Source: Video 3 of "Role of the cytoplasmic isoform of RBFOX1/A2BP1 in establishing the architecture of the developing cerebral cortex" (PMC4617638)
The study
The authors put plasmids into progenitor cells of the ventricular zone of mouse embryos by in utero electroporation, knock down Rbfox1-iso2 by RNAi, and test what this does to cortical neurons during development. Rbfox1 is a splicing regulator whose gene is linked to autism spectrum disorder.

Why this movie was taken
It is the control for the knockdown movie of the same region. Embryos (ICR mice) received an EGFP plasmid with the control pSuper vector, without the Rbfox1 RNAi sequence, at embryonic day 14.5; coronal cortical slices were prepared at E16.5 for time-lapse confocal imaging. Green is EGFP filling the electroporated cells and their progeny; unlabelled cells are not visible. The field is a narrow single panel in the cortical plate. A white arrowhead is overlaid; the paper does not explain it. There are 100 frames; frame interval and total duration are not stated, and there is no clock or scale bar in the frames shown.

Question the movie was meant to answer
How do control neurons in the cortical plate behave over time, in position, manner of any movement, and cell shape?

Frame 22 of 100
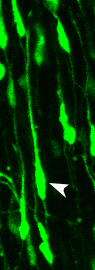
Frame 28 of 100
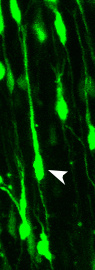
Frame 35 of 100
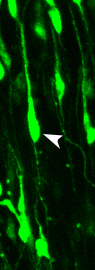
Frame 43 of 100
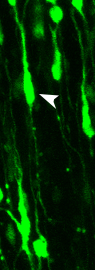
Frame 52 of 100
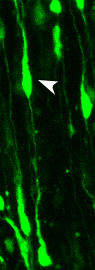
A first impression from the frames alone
Dim neurons appear to overtake the stalled neuron on the same radial track. Seen: a dim elongated profile lies just behind the neighbouring deep neuron around frames 20-35, beside its soma around 37-46, and above it by about 52-57, where it rounds up. By 63-74 a dim soma runs toward the pia, far faster than the bright somata average. A second dim profile enters the same lane around 80-82 and has risen past the soma by about 97-100, while the bright neuron gains almost nothing. Inference: if these are continuous cells, the lane supports migration throughout. The stall would then belong to the bright cell (adhesion, failed nuclear entry, early differentiation) rather than to the lane. The notes treated the first dim profile only as an overlapping cell of unknown origin.

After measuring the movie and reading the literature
Faint neurons jump past a slow neuron
In one control slice of embryonic mouse cortex, two faintly labelled neurons appear to pass one bright neuron that is hardly advancing, moving in the stop-and-jump way known for migrating neurons, but the movie cannot show that they share its track.

What could not be tested comes first: the movie has no fibre label, no cell-fate label and no depth, so neither a shared track nor the cause of the stall can be shown. The one track test that could be run came out against the claim.

Neurons of the developing cortex climb toward the pia in steps: the leading process swells, the nucleus squeezes in, then the cell waits. In this control movie the first reader saw faint neurons seeming to overtake a bright one that barely moved.

The faint bodies are real: 2 of 2 end above the one bright neuron. The first is seen behind its soma, then as a transient signal on its right flank (129 at frame 42, 40-60 before frame 37; the left flank stays low then), then as a body that rounds up above it at 58-63 and leaves by 69. From 57 to 75 it can be followed. Between 42 and 53 it overlaps saturated pixels, and some windows brighten out of order (one above the soma at frame 32), so the link to the body behind is inferred. The second waits below and beside the soma, then jumps about 25 pixels at frames 96-98 and ends above it.

The speed claim holds in part. By the same measure, the first faint cell's burst (8.3 pixels per frame over ten frames) exceeds the best bursts of 3 of 3 tracked neurons (5.8, 4.5, 4.5), but by far less than a comparison with an average suggests, and it is one cell on a stretched profile.

The stall is partly apparent. Static dots sink 24-31 pixels, so the bright neuron, gaining about 15 on screen, advances roughly 40 relative to tissue. Drift cannot cause the passing, since it runs the other way.

The shared track is not supported above the soma. The bright cell's own process can be traced upward without a break, and the first faint cell runs 5-9 pixels, several micrometres, to its left.

One similar event, read by eye, occurs in knockdown Video 4 on a neighbouring path; one event per movie says nothing about genotype.

The paper describes this movie only as smooth locomotion; Fig. 2d shows the rounded faint body unmarked. The nearest paper opened, PMC5532600, describes the wait-and-jump cycle. What is left as new is small: two passings of one slow neuron in one field. Neighbouring neurons out of phase in saltatory migration explain it. A cell-intrinsic stall on a shared fibre remains possible and untested.

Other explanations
1. Defocused parts of the bright neuron. For: contact, saturation. Against (seen): the bodies end more than 100 px and about 30 px beyond its soma, which stays. About 0.05.
2. Unrelated cells entering focus in turn. For: overlap at f42-53; early rise of the 'above' window at f32; a hazy body at the left (y about 165 to 130, f35-63) that is no longer seen after the jump. Against: right-flank transient between the two stages; intermediate positions at f64-69. About 0.25 for the link f20-35 to f57; about 0.1 for the dash; about 0.15 for profile 2.
3. Drift or slice deformation. Against: static dots move the opposite way at under 1 px/frame. It inflates the stall. About 0.02 as cause of the passing.
4. Same fibre, bright cell intrinsically blocked (first reader). For: close apposition beside the soma. Against: separate paths above; the bright cell still gains about 40 px relative to tissue. No fibre or fate marker. About 0.12.
5. A swelling or growth cone of a deeper cell. For: processes of deeper cells run here. Against: profile 1 moves on as a compact soma-sized body. About 0.1.

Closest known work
Nearest: PMC5532600 (opened, passages), review of dilation, nuclear elongation and nuclear entry giving saltatory locomotion. Same: wait, stretch and jump. Left as new: only that two such cells pass one slow neuron in one field; no passing in the passages read.
PMC4595654 (opened, passages): locomotion and fibre dependence; no passing in the passages read.
PMC5709915 (opened, passages): similar slice study; about 10 focal planes (50 um) merged every 5-15 min. If Video 3 was made so (inference), depth is lost.
PMC10939316 and PMC3904877, opened, passages: population speeds, not pairs.
PMC7822038 (opened, word search only): no match for 'overtak', 'bypass', 'same fiber'.
Ten searches surfaced no paper on overtaking on one fibre; this does not show that none exists. That later-born neurons pass earlier ones is textbook inside-out knowledge.

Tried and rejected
Straightened-lane kymograph: saturated in the middle. Fixed flank window: confounded at f29; replaced by the process-relative measure. Minimum projection for profile 2: confounded by the neighbouring bright cell. Automatic tracking in Video 4 failed. My first statement that the burst speed merely equals that of bright neurons was withdrawn after the matched comparison. No conversion to hours: frame interval not stated.

